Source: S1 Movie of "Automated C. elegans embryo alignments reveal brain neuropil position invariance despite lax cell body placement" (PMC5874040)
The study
The authors film developing C. elegans embryos on a custom single-plane-illumination microscope and write software to align different embryos in space and time, so that cell positions and early assembly of the nerve ring (the brain neuropil) can be compared between animals.

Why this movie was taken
It shows the wild-type embryo (strain OS10584, 20°C) chosen as the reference for aligning the others. Single panel. Red: his-72p::HIS-24::mCherry, a pan-nuclear marker. Green: two GFP reporters in one channel, unc-130 (nuclear; a sparse set of anterior nuclei and a few posterior ones) and ceh-17 (cytoplasmic; cell bodies and processes of sublateral neurons, ALA and a few other neurons). The paper's aligned views put anterior to the right; this is not stated for this file. Two-colour stacks, about 2 min apart; printed clock 320 to 458 min (T20 to T89). Whether frames are projections is not stated. A separate movie shows the rotation-corrected version. Scale bar 10 µm.

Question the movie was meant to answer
How do the labelled cells, their processes and the embryo as a whole change in position and shape over this period?

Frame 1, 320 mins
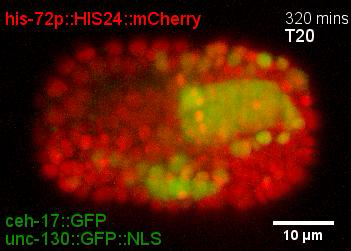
This is a C. elegans embryo passing from cell proliferation to morphogenesis. At this age, as known from other work, most embryonic divisions are finished, ventral epidermal cells are about to enclose the body, and epidermal actomyosin will later squeeze the oval embryo into a longer, folded worm. Meanwhile neurons settle into place and send axons into the nerve ring. HIS-24::mCherry marks chromatin in all nuclei. Of the two GFP reporters, nuclear unc-130 supplies landmarks, while cytoplasmic ceh-17 can reveal the cell bodies and axons of ALA and the sublateral neurons. Following them asks how neural wiring proceeds inside a body that is itself moving and changing shape.

At 320 minutes elongation has not visibly begun: the embryo is a smooth oval about 46 by 28 µm, packed with small nuclei and without a body fold. Several compact unc-130-like nuclei lie in matching positions on either side of a broad GFP-filled region, suggesting bilateral pairs. That region, about 20 µm long, far exceeds one neuron. It reaches almost to one pole and stops abruptly at mid-body, so if that pole is the head it fits the pharyngeal primordium better than the gut, though no pharyngeal marker confirms this. A second GFP-positive cluster lies at the embryo's flank. No axon is distinguishable, and this frame alone does not establish which end is the head.

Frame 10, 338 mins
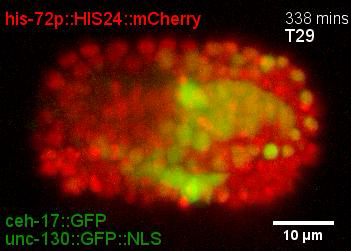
The embryo is rearranging cells inside an unchanged oval, so elongation still has not visibly begun. At the end richer in unc-130 nuclei, more compact GFP-positive nuclei become distinct and form an arc around the tip. They have either raised unc-130 expression or moved into view, and their concentration there supports, without proving, that this is the head.

The two proposed bilateral rows drift apart: one moves about 2.5 µm toward the flank cluster while its partner barely shifts. Slight rolling could cause that, but cells at the opposite end move about as far the other way, so simple rigid rolling is insufficient; local migration or twisting probably contributes.

One cell at the inner corner of the broad GFP region brightens steadily, perhaps a ceh-17 neuron increasing expression. The flank cluster becomes a tapered band pointing toward the presumed head, suggesting its cells are aligning or elongating. No separate axon is resolved.

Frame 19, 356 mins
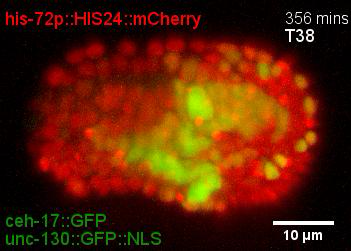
The embryo is probably leaving the plain oval stage for the bean shape that precedes elongation. From about 348 minutes a shallow notch forms just tailward of the flank GFP cluster, while that cluster's surface bulges outward. In other embryos the first indentation is ventral and accompanies epidermal enclosure and the onset of actomyosin tension, so this flank is probably ventral; the epidermis itself is unlabelled here.

Tissues move unevenly beneath it. unc-130 nuclei around the presumed head tip slide about 1 to 3 µm toward the notched flank, most on the side nearest it, while some nuclei behind the notch move inward. Bending, perhaps with some twisting, fits this better than rigid rolling.

The flank cluster separates into two bright masses, one superficial and one deeper and tailward, suggesting that distinct ceh-17-like cells are parting or brightening. Its headward taper vanished by about 348 minutes, so it was not sustained elongation. The bright inner-corner cell also shifts about 2 µm and lengthens, but no axon is resolved.

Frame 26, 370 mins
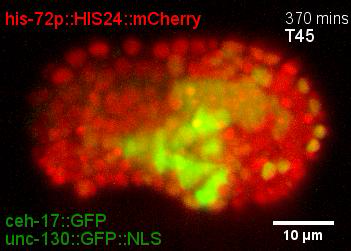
The embryo is now clearly bean-shaped. The notch deepens gradually as ventral nuclei along it move inward about 1 µm, while the presumed head tip's paired unc-130 nuclei shift about 2 µm headward. Nuclei on the opposite, probably dorsal, side also drift headward, but only about half as far, so the head is probably beginning to extend as well as shift. Epidermal actomyosin tension probably drives this bending, although neither epidermis nor myosin is marked.

The inner-corner GFP-positive cell moves about 3 µm toward the notched flank, past a compact bright nucleus that stays nearly still. Local repositioning therefore adds to whole-body bending. Its outline changes from an oval to a wedge, though overlap with a neighbour could contribute.

The deeper flank mass, earlier treated as one, resolves by about 364 minutes into a wedge and a narrow inward-pointing band about 6 µm long. The band persists and brightens. It may be a stretched cell body or an early process, but no growing tip identifies it as an axon.

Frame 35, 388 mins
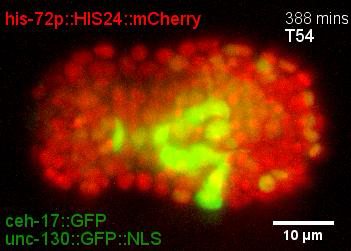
The bean-stage embryo is probably starting to roll about its long axis while its first axon appears. Its length stays near 49 µm. The notch deepens slightly until about 380 minutes, then becomes about 1 µm shallower by 388, as a ventral indentation would if it turned out of profile. A row of round nuclei, probably ventral epidermis or its precursors, becomes distinct along the notch.

The deeper ceh-17-like cells shift 2 to 3 µm inward, while several unc-130 nuclei around the presumed head move up to 2 µm toward the notched flank. Such opposed motion suits rolling if these cells lie at different depths, though local migration could add to it. The superficial cell keeps its outer end at the surface while its inner end stretches to meet the deeper mass, making a wedge about 8 µm long.

From about 382 minutes a faint, thin process, roughly 3 µm long, points headward from the deeper mass and persists at 388. It is a candidate first axon; in other embryos nerve-ring pioneers start growing headward at this bean stage (PMC11238089). The narrow band noted earlier thickens and joins the mass, so it was more likely a cell body.

Nearer the tail, a faint GFP-positive cell moves 2 to 3 µm tailward and inward with a compact neighbouring nucleus, brightening and narrowing into a spindle; neighbours may be squeezing it.

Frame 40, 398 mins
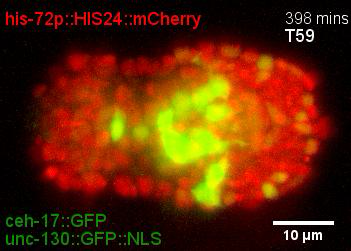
The embryo is probably rolling about its long axis, turning its ventral notch toward or away from the viewer. The original notch nuclei move outward about 1 µm while the opposite flank's nuclei move inward by 1 to 2 µm, leaving a waist on both sides. In the rotation-corrected version of this recording only one notch is present, on one flank throughout this interval and opposite a row of large nuclei that are probably dorsal epidermis. The waist is therefore best read as a single ventral indentation seen nearly face-on rather than a second, dorsal constriction; circumferential epidermal tension may still narrow the body here.

Inner ceh-17-like cells and a compact unc-130-like nucleus shift 2 to 3 µm away from the original notch, whereas unc-130 nuclei near the head's notched flank move about 1 µm the other way, as opposite faces of a turning body would.

The thin process pointing headward from the deeper ceh-17-like mass becomes clear at about 3 to 4 µm. Its reach has barely changed, so brightening is clearer than tip growth. A second faint process begins to show on a neighbouring cell.

The tailward spindle shortens and widens, weakening the idea of sustained squeezing.

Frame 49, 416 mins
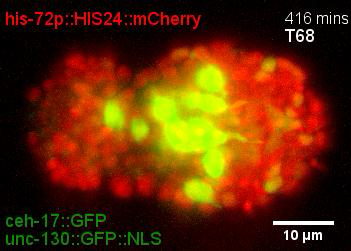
The ceh-17-like neurons are becoming distinct and extending axon-like processes while the embryo bends more sharply. The process from the deeper mass reaches about 6 µm headward, up from 3 to 4 µm, and its far end now lies beyond the earlier one, so growth explains this better than brightening alone. A second process, about 3 µm long, leaves a neighbouring cell. Both probably aim for the forming nerve ring, which is not itself marked. In other embryos, a ceh-17 reporter marks SIAV neurons, which send axons into an existing pioneer bundle (PMC11238089), so unlabelled axons may already lie ahead.

The wedge joining the superficial and deeper cells narrows and parts by about 408 minutes, leaving two cell bodies. Several inner GFP-positive cells shift 1 to 2 µm away from the original notch, as rolling would predict.

The opposite indentation deepens, most visibly after 412 minutes, to about 4 µm and becomes the sharper fold. Since the rotation-corrected version keeps a single notch, this is probably the same ventral indentation turning into profile, plus real bending toward the comma stage. The turn seems to pause at about 398 to 412 minutes and then resume.

The tailward spindle becomes a plump oval, and its compact neighbour brightens, suggesting rising reporter expression or a better position in focus.

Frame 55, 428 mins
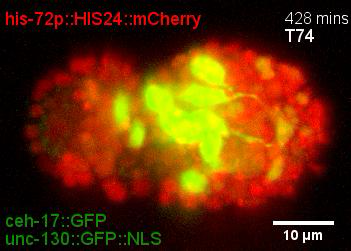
The ceh-17-like neurons are now sending processes along both sides of the head, probably as the first part of their route into the nerve ring. The process from the deeper mass lengthens modestly, from about 6 to 7 µm. The second roughly doubles to about 7 µm, and its far end now curves toward the first. A thin process from the outermost cell beside the sharper fold becomes clear and runs toward this second one, so later axons may be following an earlier one. The dim rounded GFP domain they skirt may be the pharynx, which has no specific marker.

Ahead of both tips, a wedge-shaped GFP-positive body near the head tip brightens steadily from about 412 minutes. The first tip is still roughly 3 to 4 µm from its centre, so this is more likely a cell raising reporter expression or turning into focus than axon tips meeting.

Several GFP-positive neurons shift 1 to 2 µm away from the original notch, consistent with continued rolling. Nuclei behind the fold advance 2 to 3 µm headward, as in a tail beginning to bend ventrally. The two tailward cells narrow along the body axis and stretch across it, mostly after 424 minutes, while their axial separation nearly halves. Compression beside the fold could explain this, although turning could also change their profiles. The embryo's overall length stays unchanged.

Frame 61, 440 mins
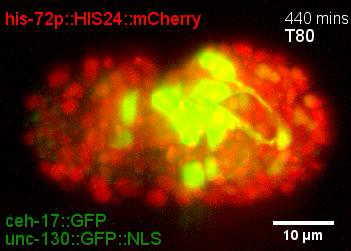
The ceh-17-like neurons have now carried their processes far enough around the head to outline a nearly closed loop, probably an early part of the nerve ring seen obliquely. The process on the sharper-fold side sweeps in a smooth arc about 10 µm long, while the other, still 7 to 8 µm, hooks at its end; both reach the compact GFP-positive body near the head tip. That body was already bright before they arrived and keeps brightening, so it is probably a cell, perhaps another ceh-17 neuron such as ALA or an unc-130 cell, with overlapping axon tips adding light. Contact is unproven because depth is unknown.

The fold shifts 3 to 4 µm headward as nuclei on its tail side advance about 3 µm, while nuclei on the opposite flank slide about 2 µm tailward. That circulation fits a tail extending along the ventral side within an unchanged shell.

Inner neurons shift 1 to 3 µm away from the original notch, and a small GFP-positive cell becomes distinct beside the isolated round one, so rolling continues at first; it seems to finish by about 434 minutes, when the view matches the rotation-corrected version.

The tailward pair move in opposite axial directions and one dims, favouring bending or twisting, with loss of focus, over compression.

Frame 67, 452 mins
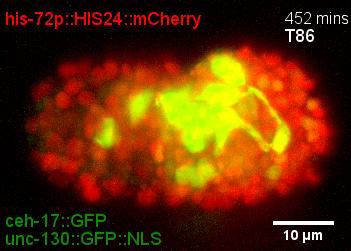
The embryo has passed a comma-like shape and keeps drawing its tail forward along the ventral side while ceh-17-like processes strengthen the loop at the front of the head. The fold advances 3 to 4 µm headward as tail-side nuclei push forward and nuclei on the opposite flank slide about 1.5 µm tailward, inside an unchanged outline. In other embryos the comma stage falls near 430 minutes (PMC5253673).

The tailward pair shows the uneven movement within: the cell nearer the fold moves about 2 µm headward, while its partner slides about 3 µm tailward, brightens and becomes a spindle. An elongating body turning back on itself could do this, with cells beyond the bend moving headward and those before it tailward, though twisting remains possible. The partner's recovery fits the earlier idea that its dimming was partly loss of focus.

The loop stays nearly closed. Its fold-side process brightens but remains about 1 µm across, so added or brighter axons are possible but thickening is not shown. Its exposed length falls to about 9 µm as nearby cell bodies, including the superficial one, move 1 to 2 µm headward, so retraction need not be involved. A small bright spur stands out briefly from the inner mass's tailward corner at about 450 minutes, perhaps an early process or only a cell edge.

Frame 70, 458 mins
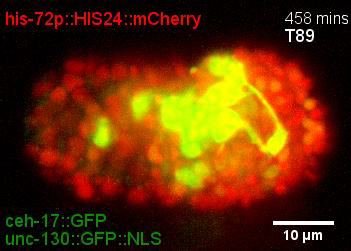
The embryo is sliding its hind body around the bend, as expected when a lengthening worm turns back on itself inside a fixed shell. On the flank opposite the fold, nuclei keep moving steadily tailward, by about 1 µm. Those at the tail end shift slightly toward the fold flank, where nuclei move headward by about 1 µm. The tailward spindle follows by about 0.6 µm. This circulating pattern favours folding over simple rolling, and it supports the fold being ventral.

The ceh-17-like loop now looks closed at the front: the hooked process's bright end merges with the compact body near the head tip, which spreads along the front of the loop. Its axons may be meeting or bundling, though overlap in depth and the saturated display could look the same. In other embryos the ring scaffold is completed around the 1.5-fold stage (PMC11238089), so closure here would be slightly early or just beginning.

A tapered projection from the inner mass dwindles to a faint thread after 454 minutes, perhaps retracting or turning out of view. The spur noted at about 450 minutes fades, which weakens the idea of a tailward process. A small GFP-positive spot brightens at the fold's edge, possibly a process tip or cell fragment.

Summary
The *C. elegans* embryo wires its brain while its body reshapes inside a fixed shell. At 320 minutes it was a smooth oval, with HIS-24::mCherry nuclei throughout and no resolvable axon. A notch formed on one flank from about 348 minutes and made a bean shape by 370. By 398 both flanks showed a waist, and after 412 the opposite flank carried a sharper fold. The rotation-corrected version of the same recording has just one notch, facing a row of probable dorsal epidermal nuclei. The notch, waist and fold are therefore probably one ventral indentation seen from changing angles as the embryo rolled, roughly a quarter turn, between about 380 and 434 minutes. In other embryos, epidermal actomyosin drives early elongation; neither epidermis nor myosin is marked here.

The ceh-17-like cells brightened and separated into distinct bodies between about 340 and 408 minutes. A faint headward process appeared at about 382, was clear at 398 and was 6 µm long at 416. A second followed, and by 440 the two outlined a nearly closed loop, probably along the early nerve ring. From about 416 the fold also travelled roughly 9 µm headward, as nuclei on opposite flanks slid in opposite directions around the bend. By 458 the loop looked closed.

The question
The movie answers partly. Whole-body change is clear: the embryo goes from oval (320) to bean (370) to waisted (398) to folded (416 to 458), though its outline lengthens only from about 47 to 51 µm. Process growth is also clear, from short (398) to long arcs forming a loop (440, 458). Labelled cells plainly change position, and rolling explains much of the movement across the body from about 380 to 434; bending and local migration are mixed with it, and depth is unavailable. The unc-130 nuclei stay concentrated around the presumed head tip, supporting its orientation. Individual neurons are not securely identified, and neither axon contact nor completion of the ring can be proven.

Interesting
1. The second process curved toward the first, and both reached one compact GFP-positive body near the head tip (428 to 440). The body brightened from about 412, before they arrived, so it is probably a cell rather than only axon tips meeting. A test embryo aligned with this one forms a similar loop and body in the same place, so the pattern repeats. In other embryos a ceh-17-labelled SIAV axon joins a bundle already formed by pioneers (PMC11238089), so these axons may be followers. Confidence is moderate for the cell, low for guidance. Single-neuron labels and ablation could test this.

2. The embryo rolled in what look like two steps, about 388 to 398 and 412 to 434 minutes, before the stage (about 1.7-fold) at which muscle twitching starts in other embryos (PMC13072950). Uneven epidermal tension, or a bending body fitting itself to the shell, could cause it. Confidence is high for rolling, low for cause. Three-dimensional tracking across embryos would show whether its direction is consistent; myosin imaging or laser cutting would test tension.

3. The broad GFP domain, probably the pharyngeal primordium by position, dimmed by only about 15% by 380 minutes, then shrank in profile as ceh-17-like cells brightened to display saturation; a smaller dim dome remained at 398. Slowly falling reporter level could explain this, as could turning and being overlapped. Confidence is moderate for slight fading, low for cause. Raw intensities, a pharyngeal marker and single-reporter strains would separate these.

